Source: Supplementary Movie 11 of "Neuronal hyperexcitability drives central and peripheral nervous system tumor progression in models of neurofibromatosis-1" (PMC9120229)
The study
The authors study neurons from mice with different germline mutations in Nf1, the gene behind the tumour predisposition syndrome neurofibromatosis-1. They compare the activity of central (retinal ganglion cell) and peripheral (dorsal root ganglion, DRG) neurons in culture and ask how it relates to nervous system tumours.

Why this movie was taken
It is the representative recording of Nf1+/neo DRG cultures, meant to be compared with wild-type and Nf1+/1809 (Arg1809Cys) cultures in separate movies. Nf1+/neo cells carry one Nf1 allele inactivated by a neomycin cassette; no drug treatment is listed. DRG cells from postnatal day 4-10 mice were grown about 10 days and loaded with Fluo-8/AM, a dye that brightens when intracellular calcium rises. Single grey-scale panel, wide-field imaging, ×10 objective. The methods give 15 Hz and a 1 × 1 mm field at 2048 × 2048 pixels; this file is 300 × 300 pixels with 300 frames, and whether it was cropped, downsampled or sped up is not stated. No clock or scale bar is visible in the frames supplied.

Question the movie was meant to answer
What calcium activity, if any, do Nf1+/neo DRG cells show over time, in which cells and how often?

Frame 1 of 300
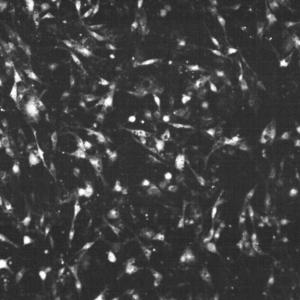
This is a mixed culture from the dorsal root ganglion, where sensory neurons normally live wrapped by satellite glia and Schwann cells. Sensory neurons usually rest silent; when one fires, voltage-gated channels admit calcium, which rises within a fraction of a second and is pumped out over seconds. Glia also signal with calcium, usually more slowly, releasing it from internal stores after cues such as ATP. Neurofibromin, the Nf1 product, restrains Ras, and in other studies its reduction makes sensory neurons more excitable. The recording asks whether cells with one inactivated Nf1 allele fire spontaneously, which ones, and how often.

Many slender bipolar cells, some lined up end to end, are probably Schwann cells, though fibroblasts are possible. Rounder, compact bodies could be neuronal somata, but also rounded or dying cells, and a few broad, dim cells with darker centres look like flattened non-neuronal cells. No marker settles these identities.

The cells have taken up Fluo-8 and mostly retain it, yet unevenly. Because Fluo-8 is a single-wavelength dye, a bright cell may simply be thicker or more heavily loaded. This frame is therefore only a baseline; activity will have to appear as each cell brightening and recovering against its own level.

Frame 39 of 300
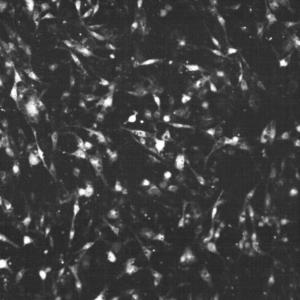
Four cells raise their calcium within about ten frames while most others stay at baseline, so the activity is scattered and not a culture-wide wave. A compact round cell near the centre jumps at about frames 31 to 33, when short processes light up from its body. They probably did not grow; calcium filling the cell made existing thin extensions visible. A neighbouring plump cell brightens gradually and is strongest at frame 39, its apparent swelling probably being fluorescence spreading from a nearly saturated body.

Away from them, a small oval cell at the left margin gives a brief transient, peaking at frame 34 and gone a few frames later, and a spindle-shaped cell above the central pair rises abruptly at frames 38 to 39.

The abrupt rises suit calcium entry through voltage-gated channels, and the plump cell's slow climb suits store release or a prolonged burst. Neither identifies a cell, because in other DRG cultures Schwann cells also show spontaneous calcium oscillations (PMC12950554). The processes make a rounded dying cell less likely for the first. The close timing could reflect a shared cue such as released ATP, or chance.

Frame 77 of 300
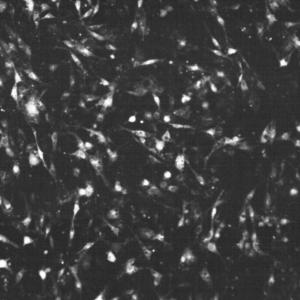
The two central cells now bring their calcium down, so their rises were transients and not a lasting overload or a dye leak. The plump cell falls steeply to about frame 60 and is back near its starting level by about 68, its body compact again, supporting the view that its swelling was fluorescence and not growth. The round cell recovers more slowly: its short process fades steadily and has nearly gone by frame 77, though its body stays bright. The spindle-shaped cell above them peaks at frame 39 and has returned to its resting brightness by about 60.

Meanwhile the small oval cell at the left margin fires twice more, at frames 44 and 74, each time rising and falling within a few frames. It is a repeater with much faster kinetics than the plump cell.

Pumps and exchangers at the plasma membrane, reuptake into the endoplasmic reticulum and mitochondrial buffering probably do the clearing. The brief events look most like short spike bursts, and the long ones could be prolonged bursts or store release in glia; no marker decides. Most other cells show no transient, so activity remains sparse and unsynchronised.

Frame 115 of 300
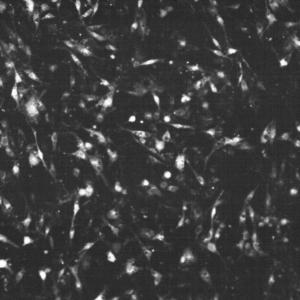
The plump central cell runs through a second calcium transient. Its body begins to brighten by about frames 83 to 90, peaks at 97 as its tapered outline fills in, and has fallen to its resting level by frame 115. It peaked before at frame 39, in the same place and with a similar size and time course, so its activity is repetitive and not a single accident.

The gradual rise and similarly gradual fall could be a run of spikes blurred by slow calcium clearance and dye kinetics, or a store-release oscillation in a non-neuronal cell. The triangular cell touching it shows no matching change beyond the edge where the two overlap, so the signal apparently does not spread by contact.

The compact round cell, which responded in the first wave of events, does not fire again. A large hazy cell or cluster at the left side of the culture, steady until about frame 90, starts to dim. No other strong transient appears, so activity stays sparse and local; this recording alone cannot attribute it to Nf1 loss.

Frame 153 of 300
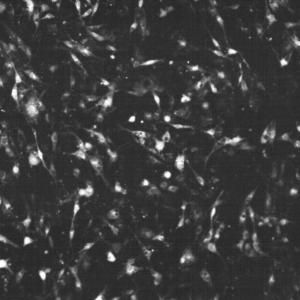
The plump central cell rests between transients and then begins to rise again: it lies at its lowest around frame 125, creeps upward from about 140 and is distinctly brighter by 153. The slow creep before a steeper rise suggests that calcium builds toward a threshold, as in a cell cycling its stores or slowly depolarising.

The small oval cell at the left margin gives another brief transient, peaking at frame 134 and over within about six frames. Its earlier events came at frames 34, 44 and 74, so it fires irregularly, unlike the central cell.

The large hazy cell or cluster at the left continues to dim, but by only about 5% over this interval. Most other cells lose a similar amount, so this part of its decline is probably shared bleaching or dye loss and not calcium clearance. Its steeper fall came earlier, at about frames 90 to 120. The size would suit a large sensory neuron with attached glia, but a mound of glia is also possible.

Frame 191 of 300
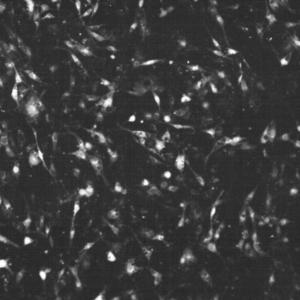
The plump central cell completes a third calcium transient: it climbs through frame 158, peaks at about 165 and is back near its resting level by 191. The rise is as large as the two before it, so the stores or channels behind it recover fully each time. It follows the previous peak by 68 frames, after a first gap of about 58, so the cell is cycling at a fairly steady pace and not firing at random. If every frame was kept at 15 Hz the cycle is about 4.5 seconds; if frames were skipped it is longer.

A steady cycle of slow, symmetrical transients suits an IP3-driven store oscillator, which glia and fibroblasts can run, but a pacemaking neuron firing in bursts would also produce it. The triangular cell touching it does not follow, so nothing suggests coupling between them.

The compact round cell and the left-margin cell stay silent. The hazy cell or cluster at the left and most other cells fade slowly together, as bleaching or dye loss would make them. Single spikes admit little calcium and could still be missed at this resolution.

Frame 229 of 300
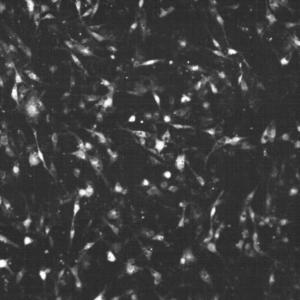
The plump central cell, which touches the triangular cell, starts its fourth calcium rise. It rests until about frame 216, is slightly brighter by 223 and clearly brighter by 229, when its angular outline fills in. Its last peak was at frame 165, so the new rise comes at about the point expected from its earlier cycle of roughly 58 to 68 frames.

Each rise so far has started slowly and steepened. A store oscillator does this when released calcium promotes further release; a neuron drifting toward threshold and then firing a run of spikes would look similar.

The triangular neighbour again shows no matching change, and no distant cell follows the central cell's rhythm, so nothing suggests spread or a shared trigger. The left-margin cell stays silent, and the large hazy cell at the left and most spindle-shaped cells only continue their slow fading.

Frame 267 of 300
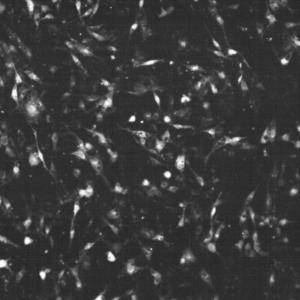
The plump central cell completes its fourth calcium transient: it peaks at about frame 232, falls clearly by 242 to 248 and is a smaller, dimmer body by 260 to 267. It has stopped the calcium entry or store release that drove the rise, and pumps and reuptake have cleared the load. Repeated full reversal argues against injury or dye overload.

The peak follows the one at frame 165 by 67 frames, almost the same as the gap before it (68), after a first gap of about 58. The cell therefore keeps a near-constant period: about 4.5 seconds if every frame was kept at 15 Hz, longer if frames were skipped. That regularity favours an intrinsic oscillator, in a glial cell or a bursting neuron, over chance input.

The triangular neighbour again does not follow. The small oval cell at the left margin gives another brief transient at frame 256, long after its last at 134, so it fires without a regular beat. A spindle-shaped cell near the upper edge brightens from about frame 235 and is still high at 267, a slow signal, probably glial. Elsewhere activity remains sparse and unsynchronised.

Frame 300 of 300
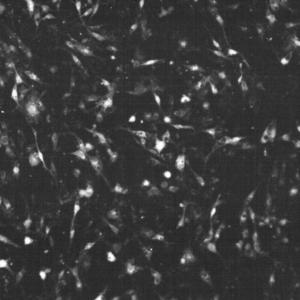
The plump central cell makes its fifth calcium rise as the recording ends. It creeps up from about frame 274, steepens after 290 and is levelling off at frame 300, when its angular outline fills in again. That is 68 frames after its peak at 232, in line with the previous two gaps of 68 and 67. The cell therefore repeats on a nearly fixed period, only the first gap being shorter, at about 58. An intrinsic store-release oscillator or a neuron bursting as a pacemaker could both do this; recovery from this rise is not recorded.

The triangular neighbour again shows no matching rise. The spindle-shaped cell near the upper edge falls back to its resting level, so it did run a slow calcium signal, probably glial and unrelated.

Across the recording, this Nf1+/neo culture shows unsynchronised transients of at least two kinds: regular slow ones in the central cell, and brief irregular ones in the left-margin cell, with a few single events elsewhere. Whether neurons produce them, or Nf1 loss raises their rate, needs markers and replicate comparison cultures.

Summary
This DRG culture mixes spindle-shaped cells, probably Schwann cells or fibroblasts, with rounder cells that may include sensory neurons. Fluo-8 brightens when calcium enters through membrane channels or leaves internal stores, and dims as pumps and reuptake clear it. One plump central cell, which touches a triangular cell, oscillates throughout: it peaks near frames 39, 97, 165 and 232 and is levelling off in a fifth rise at 300. A small oval cell at the left margin gives brief, irregular transients at frames 34, 44, 74, 134 and 256. A compact round cell jumps once at 31 to 33 and recovers slowly, a spindle cell above it fires once at 38 to 39, and a spindle cell near the upper edge runs a slow signal from about 235 to 300. Most other cells show only gradual fading, the typical cell losing about a quarter of its signal, as bleaching or dye loss would produce.

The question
The movie answers partly. A few cells show calcium transients, without a culture-wide wave. The central cell repeats with gaps of about 58, 68, 67 and 68 frames, roughly 4 to 4.5 seconds if every frame was kept at 15 Hz. The left-margin cell fires five times without a regular beat. Four cells first respond within frames 31 to 40, which may be chance or a shared cue. True elapsed time is unknown, bright bodies are nearly saturated and single spikes could be missed, so absolute rates are uncertain. Without markers or a depolarising stimulus, neurons cannot be separated from glia. The wild-type and Nf1+/1809 companion recordings also contain transients, so their presence is not peculiar to Nf1+/neo; a difference in rate cannot be judged from one field each.

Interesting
First, the central cell keeps a nearly fixed period, while its touching neighbour and all other cells fail to follow. This suggests a cell-autonomous oscillator, with high confidence for the rhythm and low for the cell type. In other DRG cultures Schwann cells oscillate spontaneously (PMC12950554), and Nf1+/- sensory neurons are reported to be more excitable (PMC4153688), so both remain possible. Tetrodotoxin, store depletion and purinergic blockers, followed by staining the same cell, would separate them.

Second, two repeating cells have different kinetics: transients of about 20 frames at half height in the central cell, and about 6 in the left-margin cell. The brief ones are the better candidates for spike bursts, but this is a guess. Electrical stimulation would show which shape a neuron gives here.

Third, some attached cells reshape: a cell on the right loses a knobbed outline and extends a tapered tip, and a rounded pair near the upper edge grows angular. Over 20 seconds this would be fast, so the file may span longer. Several small bodies also move, all in roughly the same direction; one travels from beside a spindle cell below centre to its upper end and stops there. Their shared direction suggests loose cells or debris carried by slow flow, not migration. Original timestamps would settle the time scale.

